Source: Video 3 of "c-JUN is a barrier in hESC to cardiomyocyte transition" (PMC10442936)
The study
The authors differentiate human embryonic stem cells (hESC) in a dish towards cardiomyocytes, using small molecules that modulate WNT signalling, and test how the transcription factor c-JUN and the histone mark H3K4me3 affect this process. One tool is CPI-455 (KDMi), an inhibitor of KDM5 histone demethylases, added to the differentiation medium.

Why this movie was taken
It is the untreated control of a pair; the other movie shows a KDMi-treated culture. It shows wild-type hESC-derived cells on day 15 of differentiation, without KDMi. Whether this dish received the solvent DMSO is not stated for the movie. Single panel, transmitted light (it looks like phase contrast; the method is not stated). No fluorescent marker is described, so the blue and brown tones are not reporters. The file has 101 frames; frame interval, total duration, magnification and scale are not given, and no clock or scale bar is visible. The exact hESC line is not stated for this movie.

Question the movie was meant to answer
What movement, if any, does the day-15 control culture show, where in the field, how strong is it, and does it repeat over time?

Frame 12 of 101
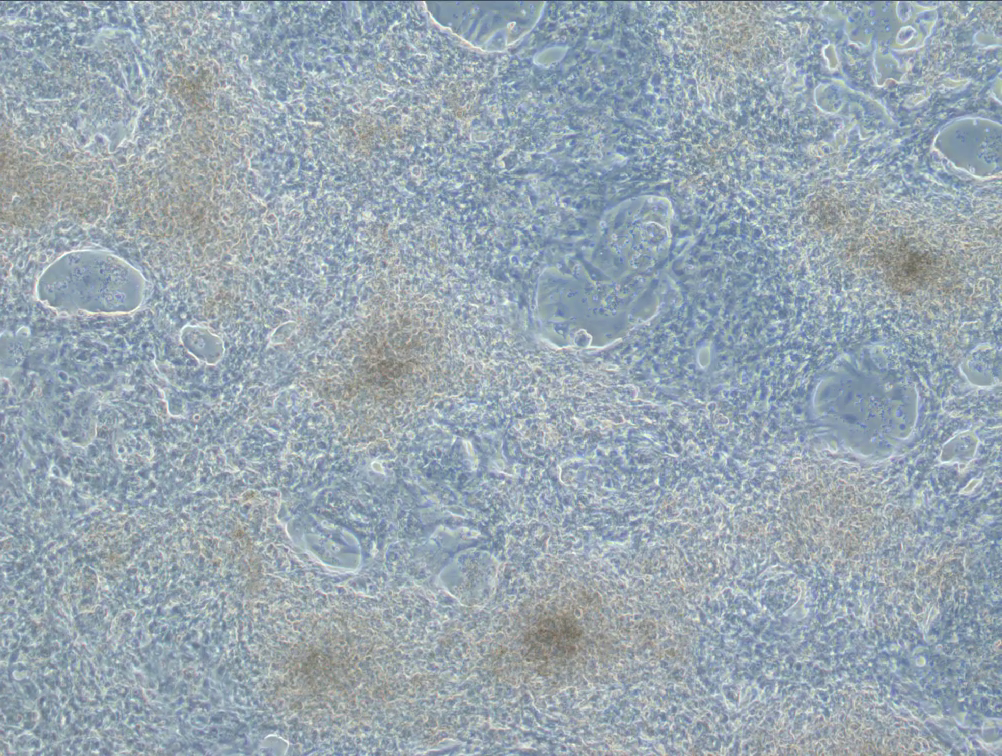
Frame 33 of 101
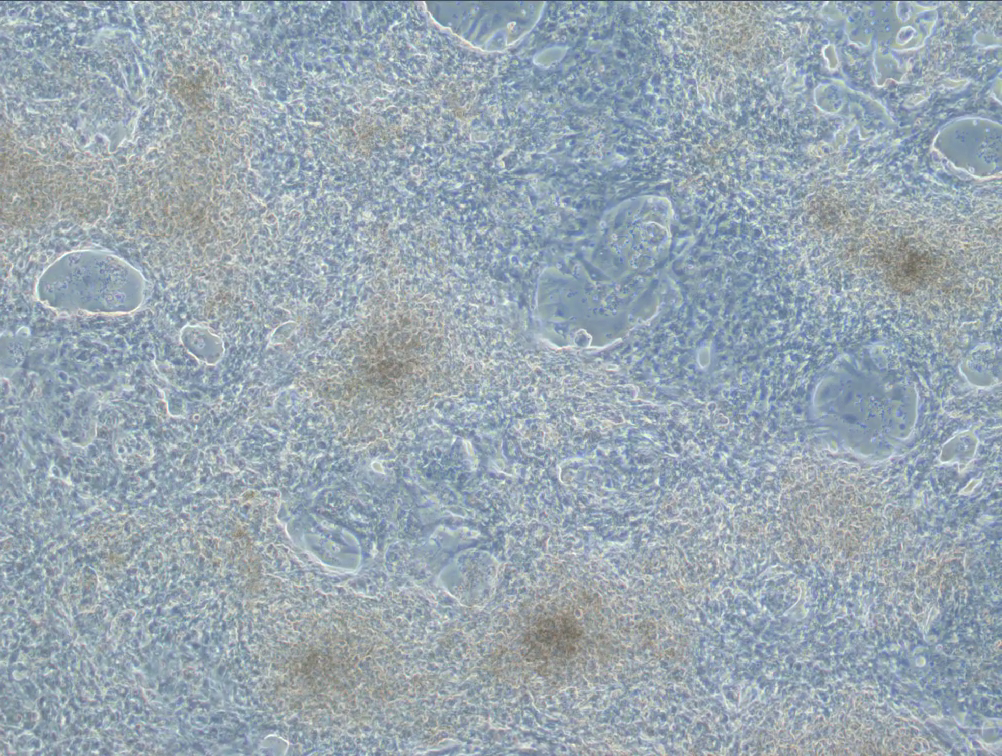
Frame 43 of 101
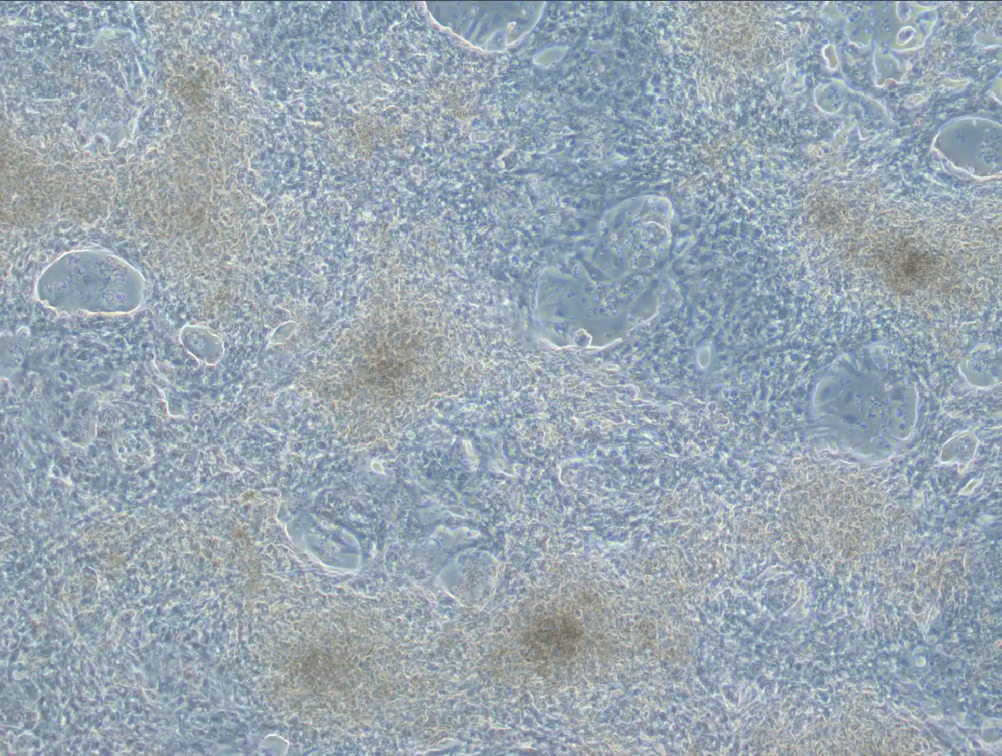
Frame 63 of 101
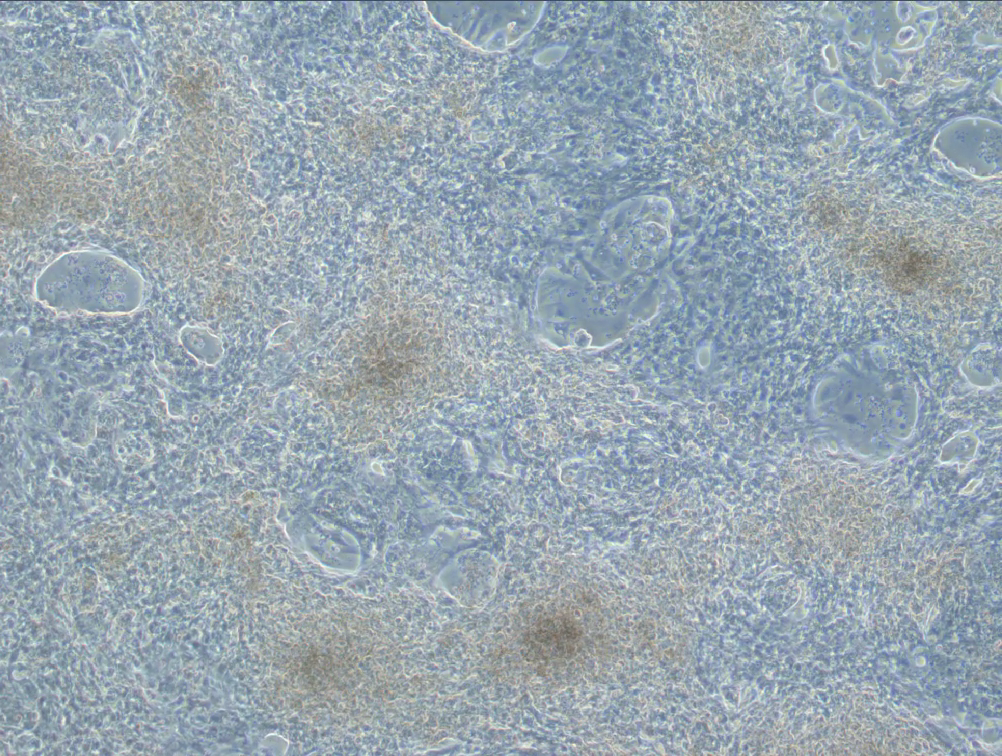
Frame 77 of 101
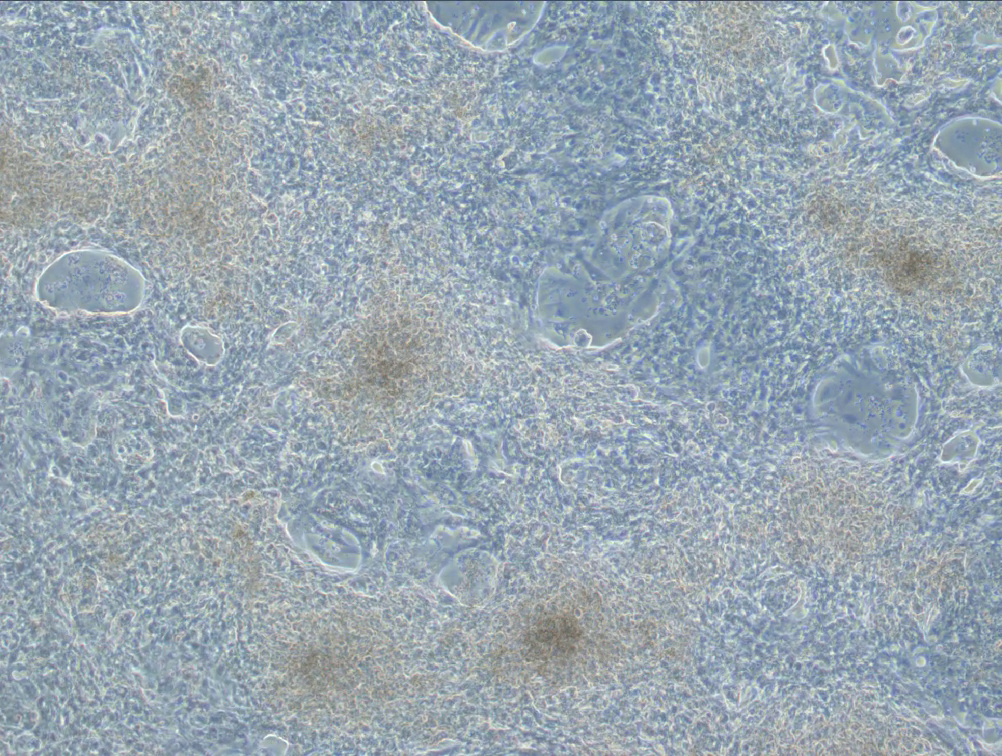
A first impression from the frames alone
Far tissue lags more each beat, skips one beat, then returns almost in step with the leader. Seen: far-side tissue shortens about 2.6, 3, 4 and 5 frames after the leading mound over the first four beats. It stays stretched through the fifth (mound onset about frame 46), then shortens at frame 58, about one frame after the sixth onset. The delay is then steady near three frames. Known: a growing delay, a dropped response and a short delay is the Wenckebach pattern of rate-dependent conduction block. Inference: weakly coupled cardiomyocytes, perhaps separated by non-cardiac tissue, sit near the limit of 1:1 conduction in an otherwise ordinary beating control. A 'beats or does not beat' score would miss this. Only one cycle of the pattern is seen.

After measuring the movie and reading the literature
Half a heart-cell sheet skips one beat
In one untreated dish of human heart cells, the upper part of the sheet lagged more over four beats, missed the fifth entirely, and at the sixth contracted from its top edge downward, opposite to its order in the seven other beats measured.

A sheet of stem-cell-derived heart cells usually contracts as a travelling wave. This control movie shows that travel failing once over the upper part of the field. It is one dish and one episode; without voltage, calcium or pacing data the mechanism is untested.

The leading mound at lower left shortened 10 of 10 times, every 10-11 frames. Far tissue followed in 8 of the 9 beats with a full window. Far-right delay was 2.8, 4.6, 5.0 and 5.8 frames over four beats, close to the first reader's estimates. In beat 5, 0 of 42 far-right, 0 of 48 central and 0 of 84 top-left tiles shortened, while 29 of 29 near-edge tiles did. A second tracker agrees. Because both sides are timed in the same frames, irregular frame timing cannot explain one region's missing beat. Some far-middle tiles (83 of 317) moved early in beat 5; I read that as passive.

The interpretation needs two corrections. First, the restart. In the seven other responding beats the near edge always preceded the top left and far right (0.00 of tile pairs reversed). In beat 6 the order was fully reversed (1.00). The top left shortened together with the mound, in a way not seen in other beats. So the short delay at frame 58 is not recovered conduction. An escape-like beat from the top side, after a 16.4-frame pause, fits best. A very late arrival through tissue outside the field is not excluded.

Second, the build-up. The near edge slowed by about one frame and stayed slow after the miss. Measured across the edge, far-right delay was 0.9, 2.9, 2.7, 2.9, then 0.8, 0.7, 0.7 frames: a step. The order within the far tissue also switched: far right led top left in beats 1 and 7-9, never in 2-4. A change of entry route could therefore produce much of the apparent Wenckebach run-up. I rate a true rising delay on one path at about 40%.

Elsewhere, the full sequence repeats in 0 of 3 movies. V1 has regional long gaps, but its motion is weak and no rising delay was shown. V2 has no regional drop, and V4 is too fast to test.

The paper uses the movie for a qualitative strength comparison only; Figs 1, 2 and 5 plot no beating, and the review history says strength was not measured. Nearest known is intermittent following, once Wenckebach-like, in human grafts on rabbit heart. What remains new is a well-resolved case in a native sheet. Whole-dish voltage or calcium imaging with pacing would decide.

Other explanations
1. Classic Wenckebach cycle, beat 6 conducted with a short delay (as proposed). For: delays rise over 4 beats, then a miss. Against: in beat 6 top left and far right precede the near edge in 1.00 of tile pairs, against 0.00 in 7 of 7 other beats; delays stay flat at 3.5-3.9 afterwards. About 8%.
2. Beat 5 conducted very late round a path outside the field, reaching the top about 11 frames later. For: the wave enters at the upper margin and the dish beyond is unseen. Against: needs about twice the longest delay seen. Not excluded; about 12%.
3. Two pacemakers with drifting phase and no conduction. For: far interval (10.5-12.8) is often longer than the mound's (10.1-11.1). Against: a free oscillator near 11 frames should have fired near frame 53; near edge precedes far right and top left in 7 of 7 other beats. Weak mutual coupling is close to the best explanation. About 6%.
4. Excitation without contraction in beat 5. Against: does not predict the reversed order next. Not tested; about 2%.
5. Artefact of timing, splicing or tracking. Against: mound and near edge beat normally in the same frames; two trackers agree. Under 2%.

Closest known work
Nearest: PMC12477673 (opened passages). Human iPSC-derived engineered tissue grafted on rabbit heart follows intermittently, 2:1-4:1, with a Wenckebach-like rising delay in at least one preparation. Same: human stem-cell cardiomyocytes intermittently following a neighbour. Different: graft on a host, calcium imaging, no gap-junction coupling found. Left as new: one miss plus reversed next beat inside one unpaced native hESC-derived sheet, by unstained video.
PMC6438583 (opened passages): tissue with many non-conducting cells shows conduction blocks along branching paths; a plausible substrate, no beat-by-beat skip in passages read.
PMC12900431 (opened passages): phase resetting in human iPSC-CM spheroids and blocked or expressed ectopic beats; resetting logic shared, experiment differs.
PMC4935945 (opened passages): simulated Wenckebach-type block at a heterogeneity.
PMC5339708 (opened passages): pacemaking sites and activation maps in hESC-CM sheets; no dropped beat in passages read.
PMC9299844 (opened passages): cells stretched by stronger neighbours in hiPSC-CM sheets; relevant to passive motion.
PMC4452796 (abstract only): spatial and temporal instability in rat monolayers.

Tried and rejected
Frame-timing and duplicate-frame artefacts and drift: rejected. Passive recoil read as a beat: slow in frames 51-56, unlike one-frame active drops. Usual passive top motion as the source of the reversal: rejected, rate 0.140 in beat 6 against 0.002-0.022 in other beats. A smooth single-path rising delay: not supported once near-edge slowing and the order switch are counted. Code errors in checks were redone in a check. A check's mound row and its beat 6 top-left value (0.7, 71% of tiles) came from a window that opened too late; a check replaces them (0.2, 84 of 84). V4 gap counts discarded.

